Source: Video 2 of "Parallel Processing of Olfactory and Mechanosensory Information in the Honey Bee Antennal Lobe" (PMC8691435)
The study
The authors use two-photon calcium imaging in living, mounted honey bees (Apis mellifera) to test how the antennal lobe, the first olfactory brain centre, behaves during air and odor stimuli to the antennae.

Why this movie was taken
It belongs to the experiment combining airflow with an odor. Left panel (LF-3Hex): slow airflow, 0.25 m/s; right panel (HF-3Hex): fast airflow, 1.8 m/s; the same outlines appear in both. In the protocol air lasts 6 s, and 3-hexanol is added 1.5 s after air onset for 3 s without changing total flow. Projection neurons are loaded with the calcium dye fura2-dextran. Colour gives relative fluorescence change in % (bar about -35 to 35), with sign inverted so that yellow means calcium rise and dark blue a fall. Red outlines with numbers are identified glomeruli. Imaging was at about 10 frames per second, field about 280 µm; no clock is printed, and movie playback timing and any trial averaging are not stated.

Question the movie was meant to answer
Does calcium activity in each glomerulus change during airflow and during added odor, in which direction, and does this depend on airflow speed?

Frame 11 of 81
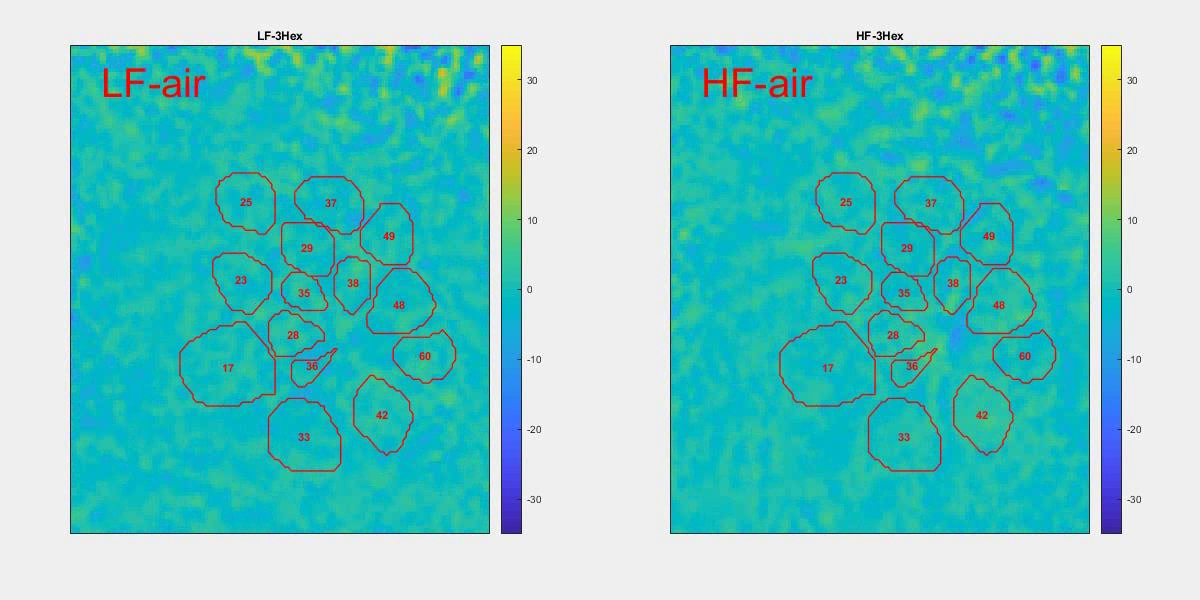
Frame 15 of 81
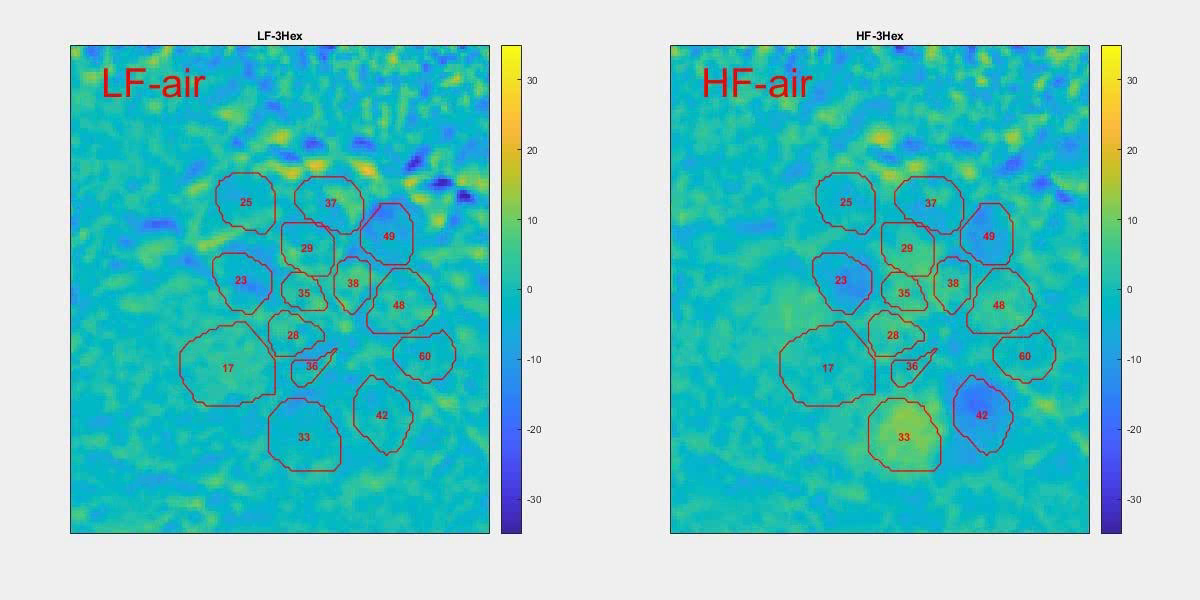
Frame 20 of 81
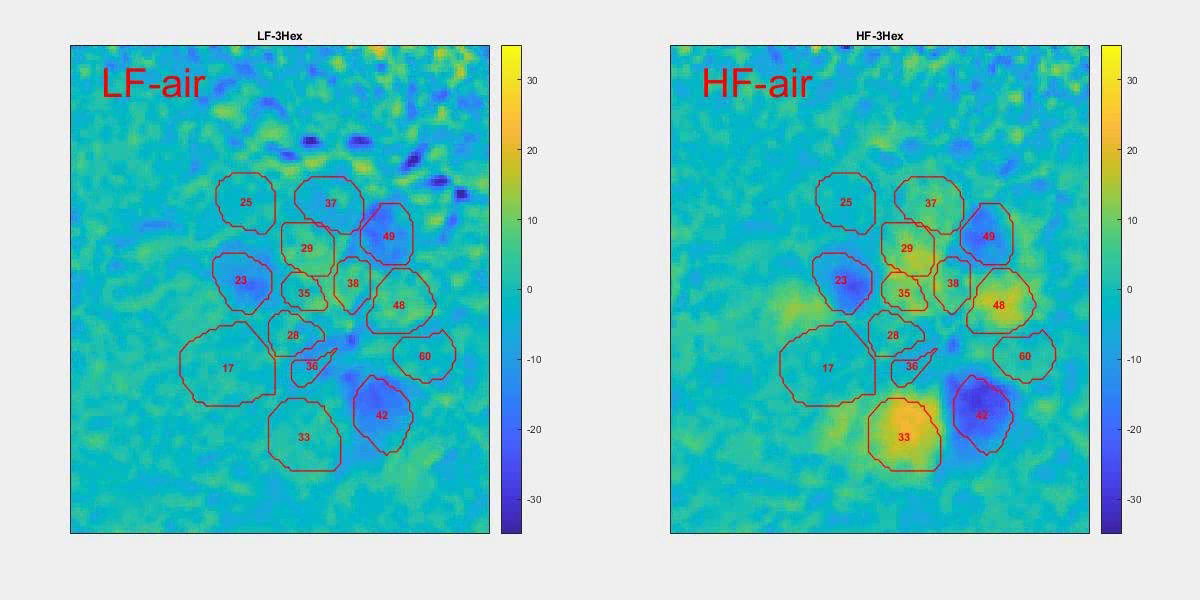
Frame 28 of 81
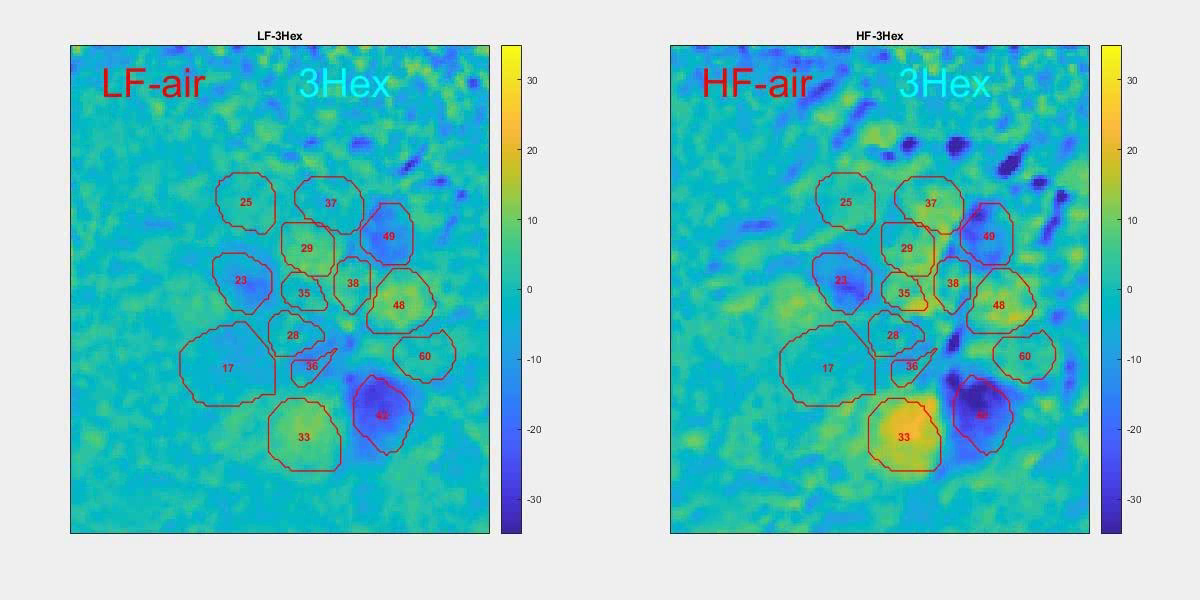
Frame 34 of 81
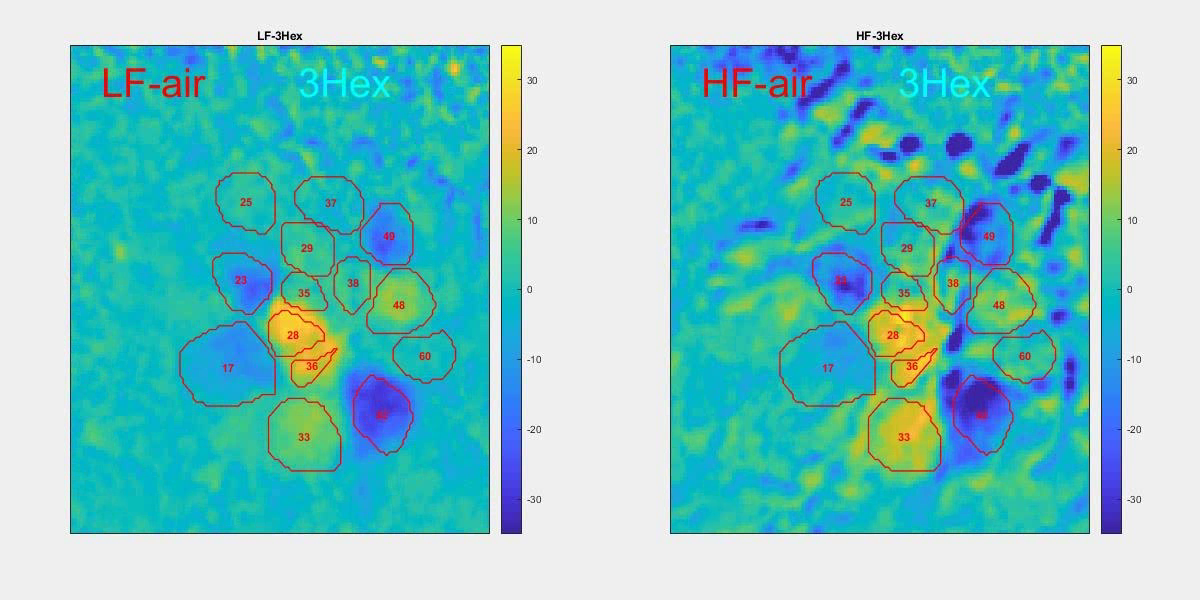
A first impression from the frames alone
With slow air, suppression comes first and excitation follows several frames later, so the two halves of the air map have separate timing. Frames: in slow air 23 and 49 are already low by frames 14-17 and 42 is falling by 17-20, while 33 is still at baseline at frame 20 and only clearly raised by 23-28. In fast air 33 is raised by frame 14, together with the fall in 42. The onset jolt appears in both panels at frame 12, and suppression starts at similar times, so late arrival of air does not easily explain the lag of 33. Inference: inhibition may have a lower flow threshold or faster route (for example mechanosensory input to local interneurons), while the drive to 33 must build up or first overcome inhibition. The background predicts no such ordering.

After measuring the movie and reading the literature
In slow air, some excited glomeruli respond late
In what appears to be one bee, slow air quiets three smell-processing units about 0.2-0.8 s before it excites three others, whereas fast air changes all six within about 0.2 s; the cause, brain or slow build-up of the air stream, is untested.

When air blows on a bee's antennae, some glomeruli are excited and others suppressed. The first reader saw that in slow air certain suppressed glomeruli change first. The cause could not be tested: no airspeed trace, single trials, blockers or other bees' movies exist here. The order itself is real. In the main movie's slow panel 49, 23 and 42 pass 3% at frames 14-16, and 29, 48 and 33 at 18, 19 and 22; in the fast panel all six pass at 14-15. Over five slow panels from four movies, excited follows suppressed in 45 of 45 pairings (43 of 45 at half amplitude), against 16 of 27 (9 of 27) in fast air. The outlines are identical, so this is apparently one bee.

For 33 the lag is not a detection effect: its fast response, shrunk to slow size, predicts onset at frames 14-16, but it was seen at 19-22. Glomerulus 29 in LF-Wag is less secure. Both halves of 33 are late, which argues against bleed from 42. Some motion residue remains after the onset jolt.

The wider claim of two halves fails. Suppressed 17 reaches threshold only at frames 23-32 in slow air, 28 is late where detectable, and 42 itself lags by 1.4-2.4 frames. Averaged heat maps appear to show excited 39 as early as suppressed 36. Only one bee of seven clearly suppresses 49 in slow air.

The likeliest reading, an inference, is that glomeruli differ in sensitivity, so weakly driven ones start later. The paper reports the related amplitude rule: excitation grows with airspeed, inhibition does not. A slowly building stream could exaggerate the order; odor reaches 28 three frames later in slow air. A uniform delay cannot explain it, because 23 and 49 do not shift. Early inhibition that excitation must overcome is possible, since 37 dips first, but 33 does not dip consistently. A Johnston's organ route is unlikely given the fixed pedicel and the coating result.

Supplementary Figures 5-6 plot these traces; the text does not discuss their timing, and Supplementary Figures 1-4 contain none. In bee odor responses excitation leads inhibition, 313 against 351 ms (PMC11377060). What is left as new is a speed-dependent order among six glomeruli in one animal. Flow traces and latencies from all seven bees would decide.

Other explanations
1) Inhibition is the faster or lower-threshold network route and excitation must overcome it: about 0.2. For: 37 dips in all 5 LF panels, and in HF dips to -3 to -5% before rising at 17-18; 33 dips to -2.4% in LF-3Hex. Dye kinetics would favour the opposite order (fast rise, slow decay). Against: minimum of 33 is only -1.4 in LF and -0.9 in 24Hz, with no dip in LF-Wag or 4Hz; suppressed 17 is later than excitation; 18/39 early in heat maps; no pharmacology.
2) Slow flow ramp or transport in LF. Tube transit about 0.6 s at 0.25 m/s versus 0.08 s at 1.8 m/s (my arithmetic, 15 cm tube). Authors describe a rectangular profile without showing it over time; Supp Fig 1 is a photograph only. A ramp must be combined with different thresholds to give an order. Pure uniform delay is rejected in this bee; ramp contribution is open.
3) Motion, bleed from 42, or small amplitude: about 0.1 for a substantial part. Scaling control and both halves of 33 speak against; 29 in LF-Wag is not secure and residual texture persists.
4) Johnston's organ route, as the reader suggested: unlikely. Pedicel fixed; coating the flagellum abolished air responses shown, including suppression of 42 in HF.

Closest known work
Nearest opened: PMC8691435 (source): same data; traces plotted and amplitude asymmetry reported; left as new is only the ordering of onsets in slow air and its loss in fast air, in one bee.
PMC11377060 (opened by passages): bee projection neurons, odors; excitation 313 ms precedes inhibition 351 ms. Similar preparation and measurement; opposite order, odor not air.
PMC13596557 (opened by passages; moth model preprint): response type depends on wind speed; slow inhibition follows excitation. No inhibition-first order in the passages read.
PMC9667105 (opened by passages; review/model): air responses change with wind speed; excitation then slow inhibition.
PMC8529024 (abstract only, not opened).
Longer latency for weaker stimuli is established general knowledge.

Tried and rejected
Outline segmentation failed; circular regions used instead. Rejected as main causes: small amplitude (except 29 in LF-Wag), bleed from 42, uniform late air, duplicated frames. Motion is reduced as a concern, not excluded. 'All suppression before all excitation' rejected: 17, 28 and 42, 39 in heat maps. 35, 37, 60 gave unreliable LF half-times. Offset timing not analysed. Not possible: other bees' latencies, single trials, flow over time, pharmacology.

